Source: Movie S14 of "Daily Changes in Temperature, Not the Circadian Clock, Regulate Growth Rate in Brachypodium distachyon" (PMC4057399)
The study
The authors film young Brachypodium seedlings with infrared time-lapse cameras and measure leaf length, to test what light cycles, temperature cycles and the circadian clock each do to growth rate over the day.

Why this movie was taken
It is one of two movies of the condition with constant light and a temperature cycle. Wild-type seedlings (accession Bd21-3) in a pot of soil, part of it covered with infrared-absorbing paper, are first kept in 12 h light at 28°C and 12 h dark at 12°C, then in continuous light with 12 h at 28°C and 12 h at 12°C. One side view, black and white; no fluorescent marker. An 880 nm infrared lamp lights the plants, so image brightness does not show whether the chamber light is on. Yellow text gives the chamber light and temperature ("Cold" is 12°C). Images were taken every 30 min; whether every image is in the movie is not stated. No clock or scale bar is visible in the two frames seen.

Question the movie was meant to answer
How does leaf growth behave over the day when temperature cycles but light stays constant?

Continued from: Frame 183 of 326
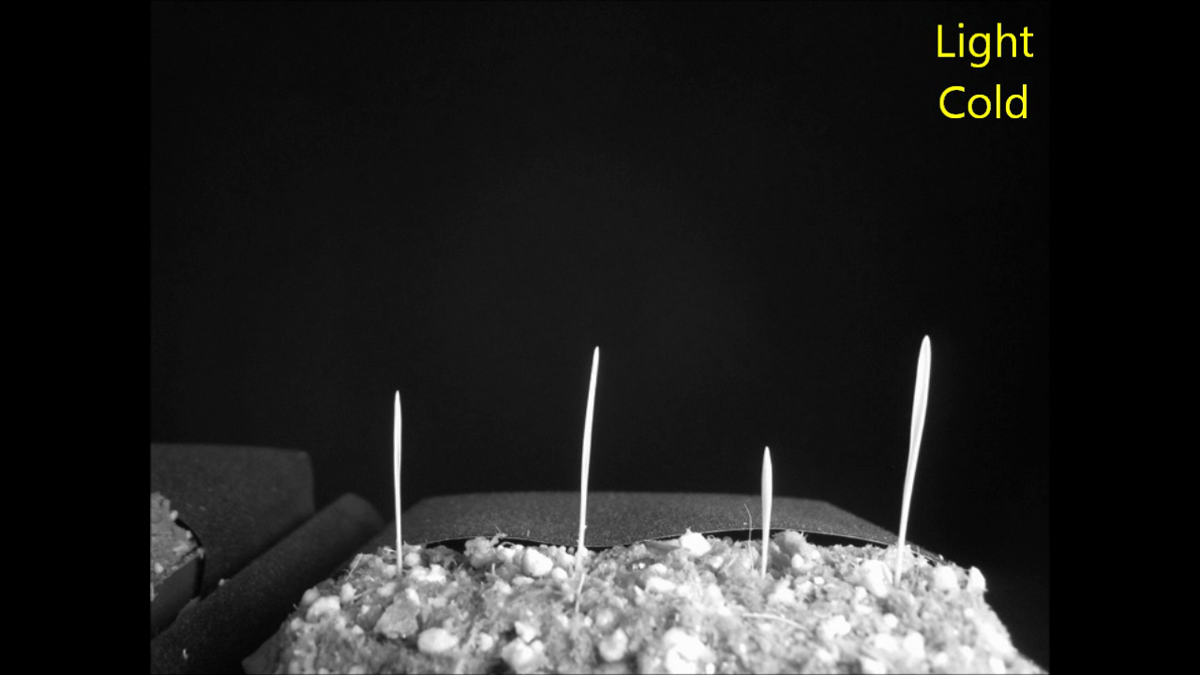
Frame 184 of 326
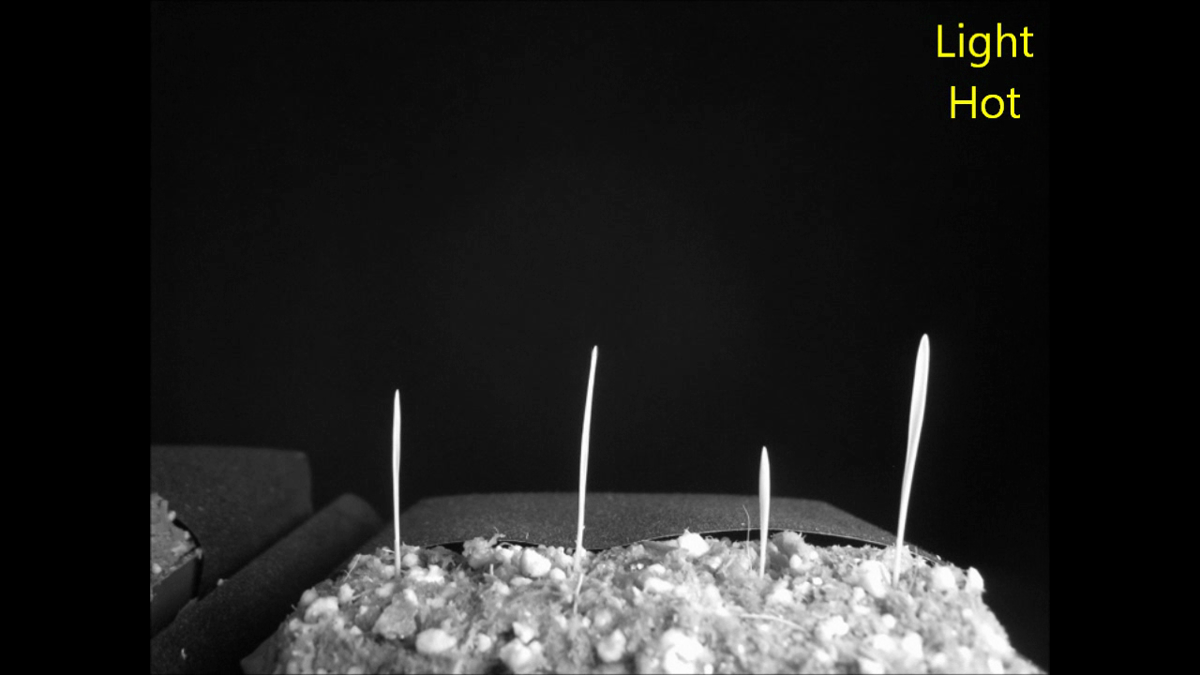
The seedlings have just met their first warming without a change in light, and their growth may already be starting to respond. The three taller leaf tips rise about twice as far as in a typical cold image, though still by less than 1% of their length, and the shoot beside the bent strand hardly moves. The pot has also shifted slightly sideways, so one image cannot establish a rate. No blade has opened, and no shoot has changed its lean.

A short lag would be expected: the soil around the basal growth zone must warm before its cells can speed up metabolism and wall loosening, and earlier recoveries took up to four frames to become clear. Because the light was already on, any acceleration now cannot be caused by lights coming on. It would point to temperature, although a clock timed to the usual dawn could still contribute, since the warmth arrives at that same hour.

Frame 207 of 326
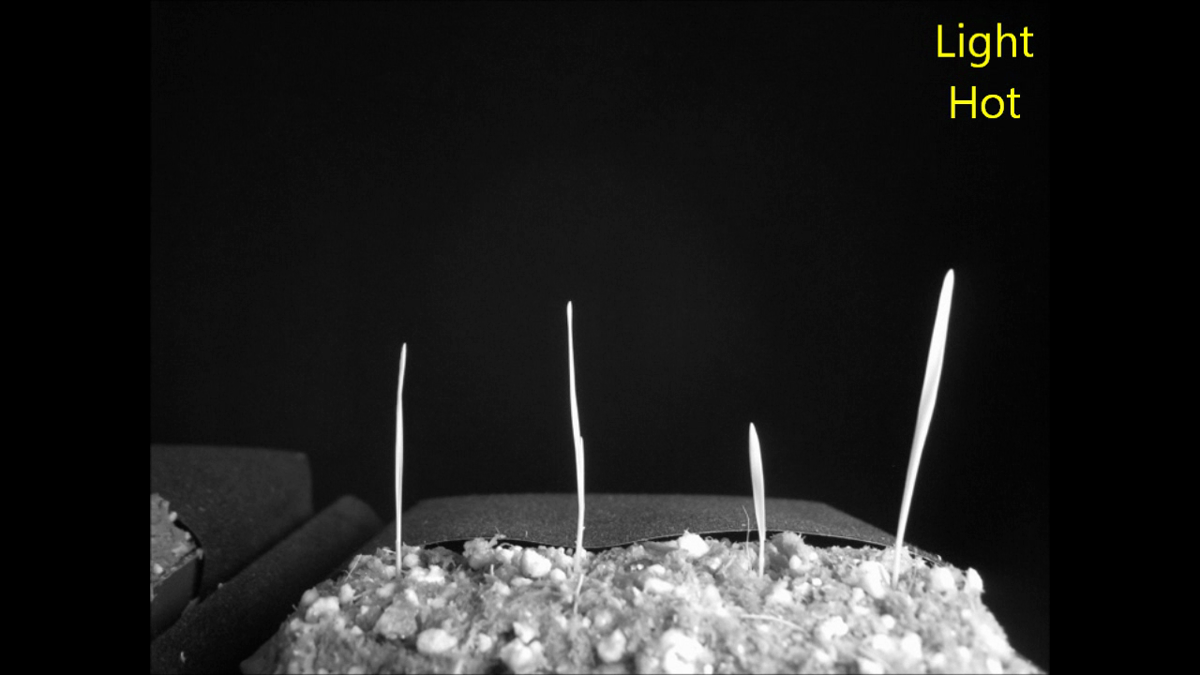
The seedlings speed up again on warming with the light unchanged, so lights coming on are not needed for recovery. The left- and right-edge shoots lengthen by about a quarter and the other two by about a fifth; the middle shoot gains about three times what it did in the lit cold. Growth is faster within the first four frames in all four, although the shoot beside the bent strand takes longer to reach its full rate, then stays nearly even. So quick a response fits 28°C directly releasing cell expansion in the basal growth zone; in other grasses, leaf growth follows temperature within minutes (PMC4783369). A clock timed to dawn remains possible, but with no clear rise before warming it has little visible support.

The middle shoot reverses its lean, and the right-edge leaf straightens before tilting outward again, supporting nutation. Late on, a small step appears partway up the middle shoot and climbs faster than the first leaf's own tip. It lies well above the shoulder left by the coleoptile, so it is most likely the tip of the second leaf, emerging alongside the first.

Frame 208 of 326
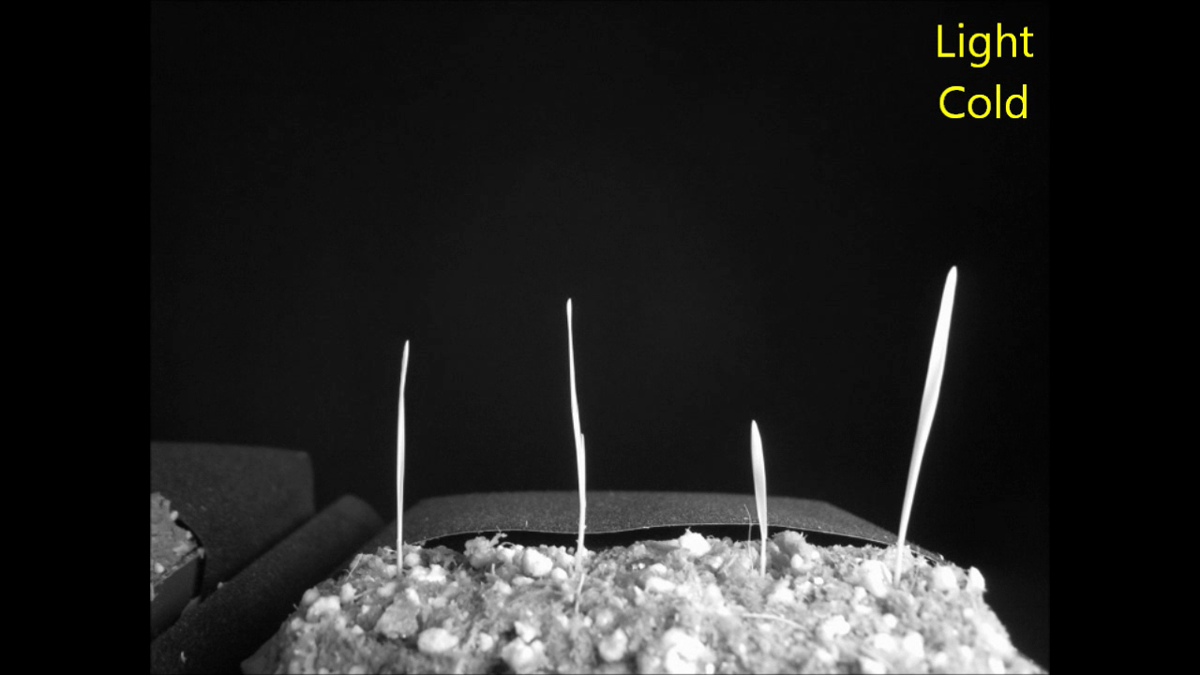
The seedlings have just entered their second cold phase in continuous light, and elongation has not yet slowed. All four first-leaf tips gain about 1% in this one image, several times the small shift of the soil, and the second leaf on the middle shoot rises too. Part of the first leaves' gain offsets a smaller step in the image before, so the two together run at close to the warm rate. The shoots stay turgid, and no further blade has opened.

The growth zone near the soil is probably still close to 28°C, since soil and tissue cool more slowly than air, so its cells can keep expanding briefly. This phase repeats the first lit cold. If elongation falls again within a few images, direct cooling of metabolism and wall loosening is supported once more. A clock timed to dusk would remain possible, because the cold still comes at the usual hour.

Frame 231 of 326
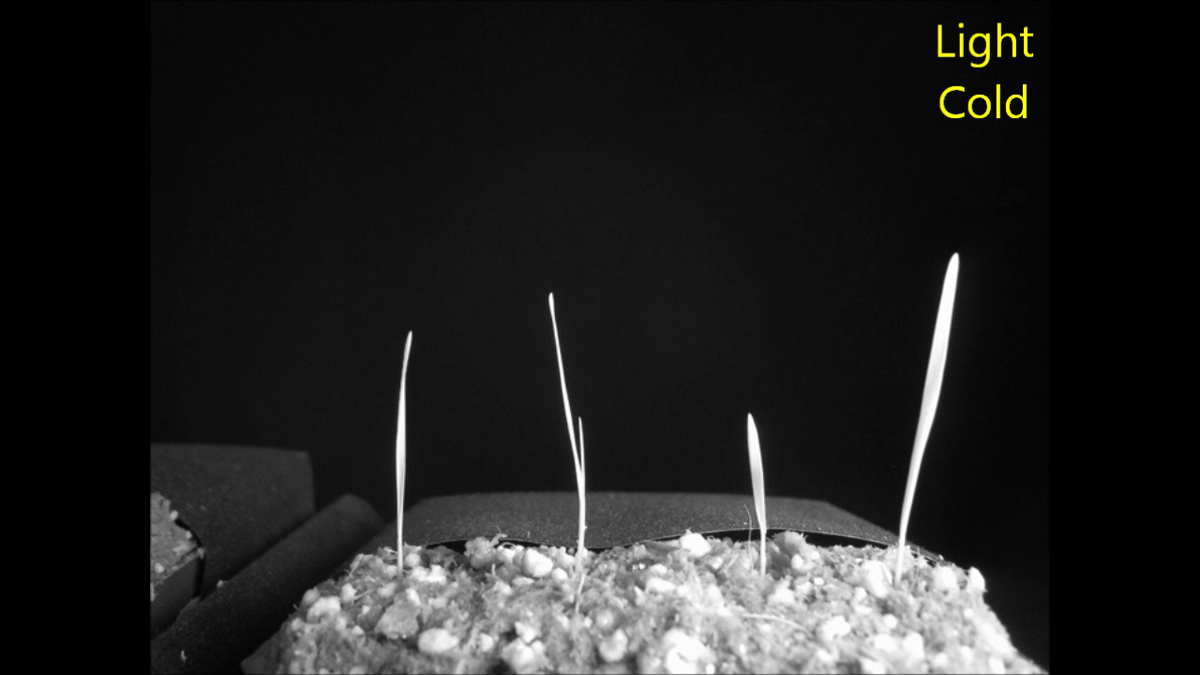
The seedlings slow again in their second lit cold, repeating the temperature brake without darkness. The first leaves lengthen by only about 3 to 5%, against a fifth to a quarter in the preceding warm phase. The low rate is evident early, and no clear acceleration precedes rewarming. Direct cooling of cell expansion in the basal growth zone remains the simplest cause, though a clock timed to dusk is not excluded. On the middle and right-edge shoots the gain is also below the 6 to 8% of the first lit cold, so the first leaves are perhaps nearing maturity, when fewer cells still expand.

On the middle shoot, the step grows into a distinct pointed tip that rises more than twice as far as the first leaf's tip, which confirms a second leaf with a younger growth zone still elongating at 12°C. It too has slowed, to a fraction of the pace at which it emerged in the warmth. The first leaf steadily tilts away from it, probably as its blade separates from the emerging leaf, so nutation need not explain this lean.

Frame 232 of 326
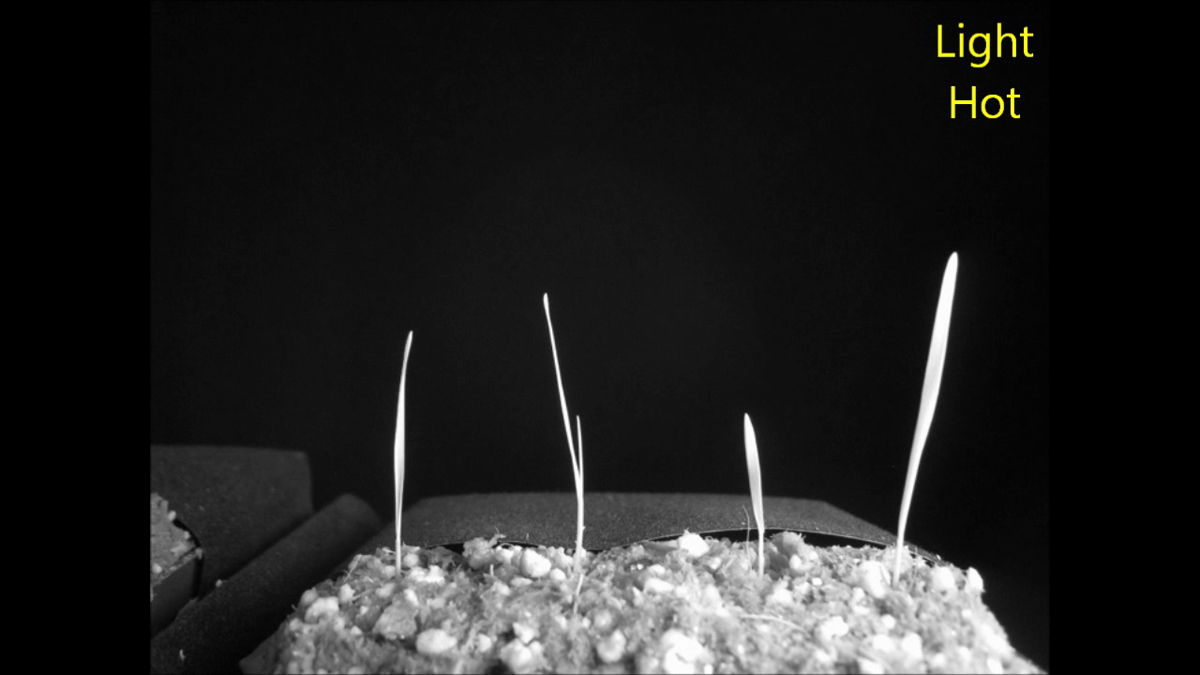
The seedlings have just been warmed for the second time without a change in light, and one image is too soon to show whether their cells have sped up expansion. The first-leaf tips stay at almost the same height. The second leaf of the middle shoot may be a hair higher, but this is too small to call an acceleration. A lag is expected, because the soil around the basal growth zones must warm first.

The middle shoot's first leaf tips slightly further from the second leaf, by a little more than the small sideways shift of the whole pot, continuing the separation seen in the cold. The leaves remain turgid.

This warming tests the idea that the first leaves are maturing. If they recover less than the fifth to a quarter gained in the last warm phase while the second leaf speeds up, leaf age would be setting how strongly each growth zone responds to temperature. A clock timed to dawn still cannot be excluded, because the warmth arrives at its usual hour.

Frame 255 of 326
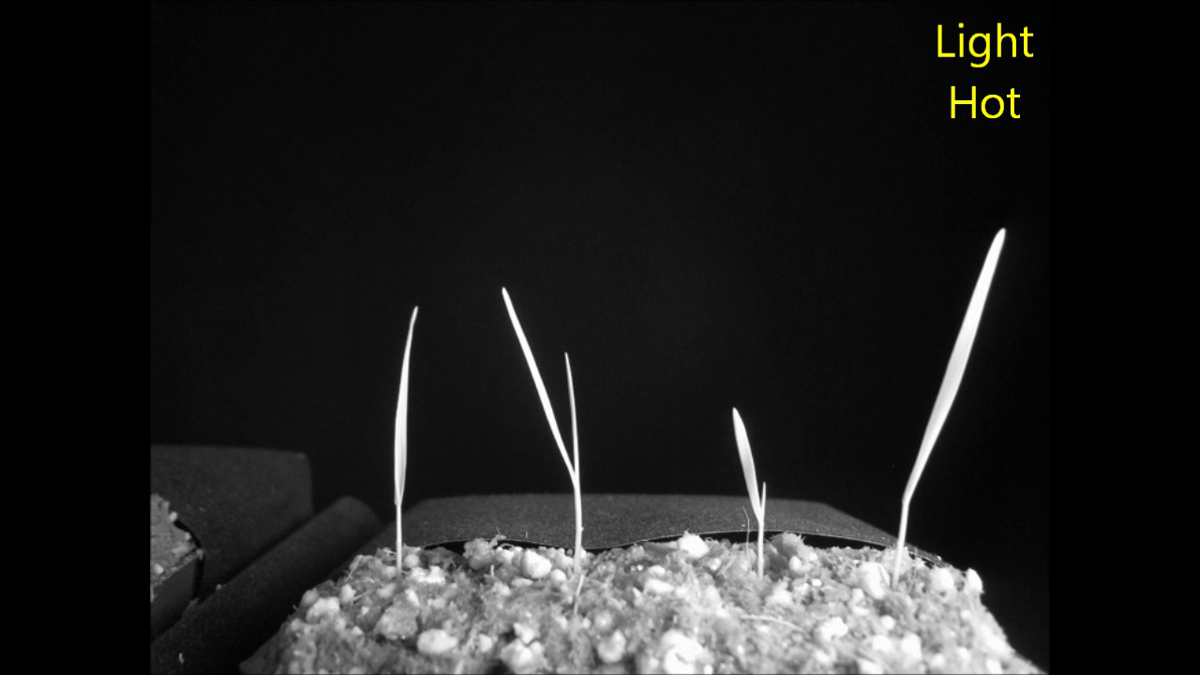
The seedlings are shifting growth from first leaves to second leaves, so the same warmth now produces different responses according to leaf age. First leaves lengthen by only about 5 to 11%, well under the fifth to a quarter of the previous warm phase, which supports their maturing: fewer basal cells probably remain able to expand. The middle shoot's second leaf instead gains about 40% in height above the soil, starting within about four frames and staying nearly even, so its younger growth zone responds strongly to 28°C. Light has not changed, though a clock timed to dawn is still possible.

The shoot beside the bent strand also sends up a second leaf, visible a little before the middle of the interval, as its first leaf tips aside. The middle and right-edge first leaves swing outward above sharp bends, probably where blade meets sheath. This opening explains the right-edge leaf's outward lean better than my earlier nutation reading, and probably exposes the blade to more light.

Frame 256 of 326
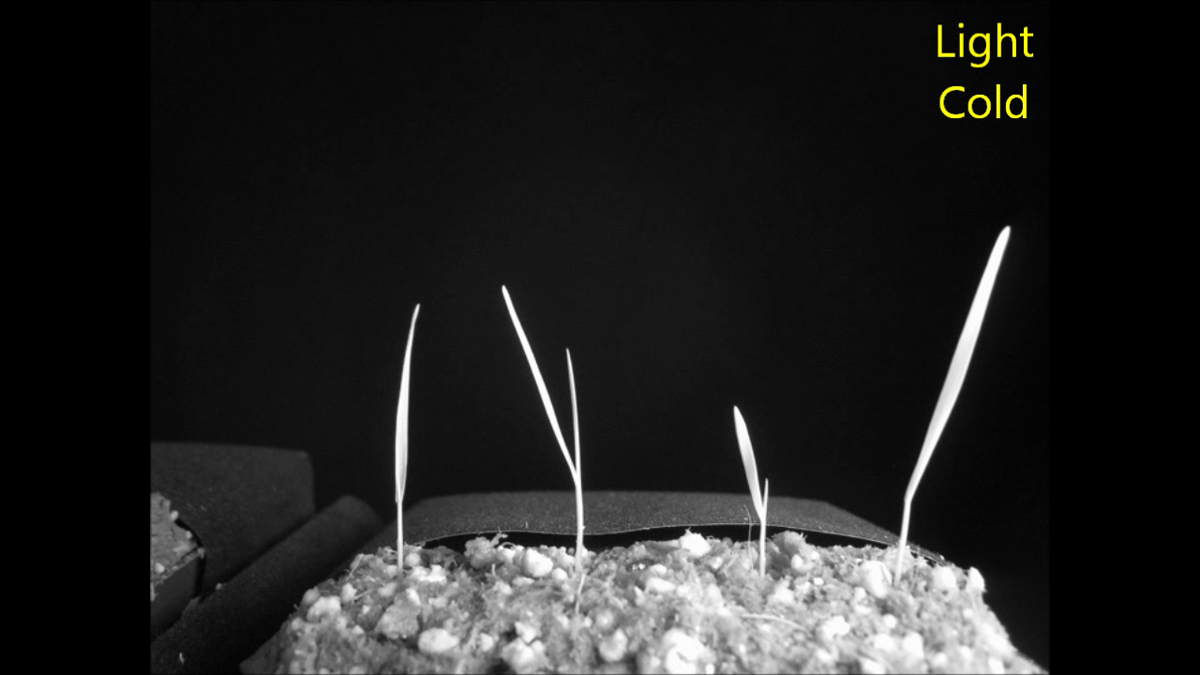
The seedlings have just entered their third cold phase in continuous light, and the young leaves have not yet slowed. The second leaves of the middle shoot and of the shoot beside the bent strand each gain about 1 to 2% in this one image, beyond the small shift of the soil; for the middle one that is close to its warm pace. The first-leaf tips rise less, and most of that only reverses a dip in the image before, so they show no clear growth. A brief carry-over in the second leaves is expected, because their basal growth zones are still warm. The leaves stay turgid.

This phase tests the younger leaves. The middle shoot's second leaf has just shown a strong response to 28°C; if it now falls well below its warm rate, the temperature brake acts on a young growth zone and the slowing cannot be put down to maturing. A clock timed to dusk would remain possible, since the cold again comes at its usual hour.

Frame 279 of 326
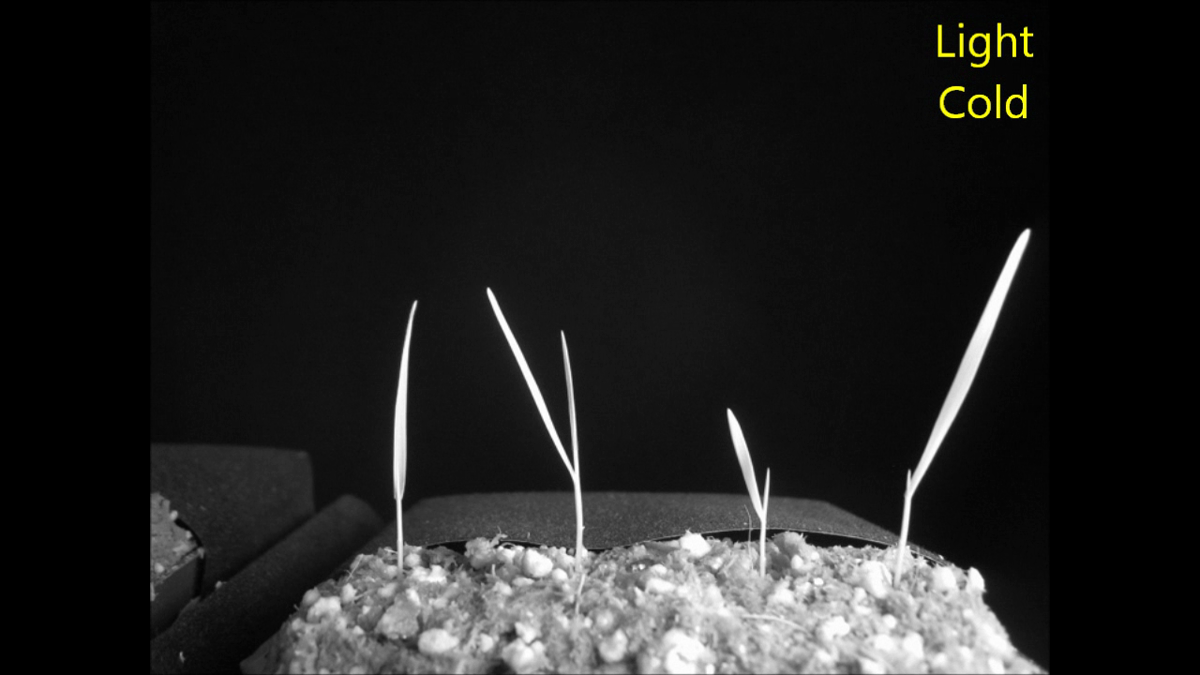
The young second leaf of the middle shoot slows sharply in the lit cold, so the temperature brake acts on an actively growing leaf and cannot be put down to maturing. It gains about 8% in height above the soil, against about 40% in the preceding warmth. The low rate is evident within about four frames and stays nearly even, with no clear rise before rewarming. This again fits 12°C directly slowing cell expansion in the basal growth zone, although a clock timed to dusk remains possible.

Growth does not stop: the second leaf beside the bent strand gains about a tenth, and the right-edge shoot pushes out a new pointed tip at its bend, probably its second leaf, about a third of the way through. First leaves lengthen by at most about 1.5%, as expected if they are nearly mature.

The middle and right-edge first leaves keep swinging outward, probably through slight uneven expansion where blade meets sheath, so blade opening continues in the cold.

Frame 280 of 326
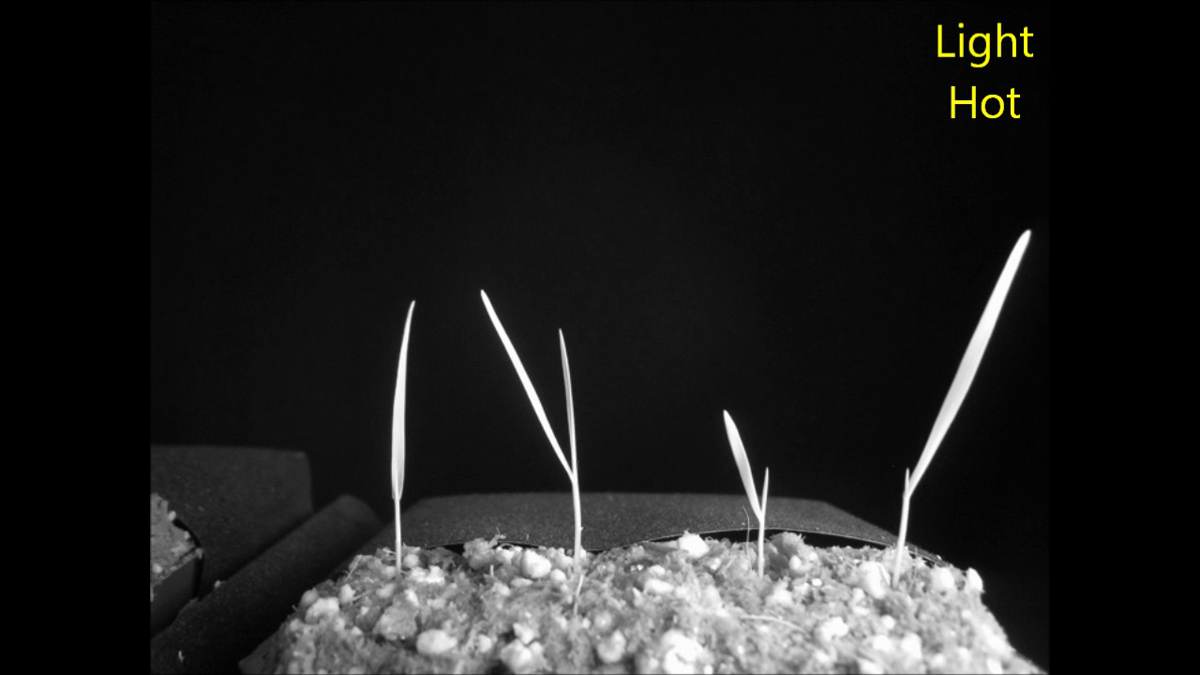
The seedlings have just been warmed for the third time with the light unchanged, and two of the second leaves already seem to be speeding up. The second leaves of the middle shoot and of the shoot beside the bent strand each gain about 1 to 2% in this one image, roughly three times their step per image in the cold. The right-edge second leaf shows no such jump, so one image cannot yet establish a rate. If temperature directly limits these young growth zones, fast growth should be clear in all of them within about four frames. A clock timed to dawn is still possible. The first leaves show no clear lengthening.

Blade opening responds as well. The first leaves of the middle shoot, the right-edge shoot and the shoot beside the bent strand tip slightly further outward, by more than the small sideways shift of the pot. The middle leaf tipped in the same way at the previous warming. Cells where blade meets sheath may be responding quickly because they are in the air, or a change in transpiration or airflow may be bending the blades slightly.

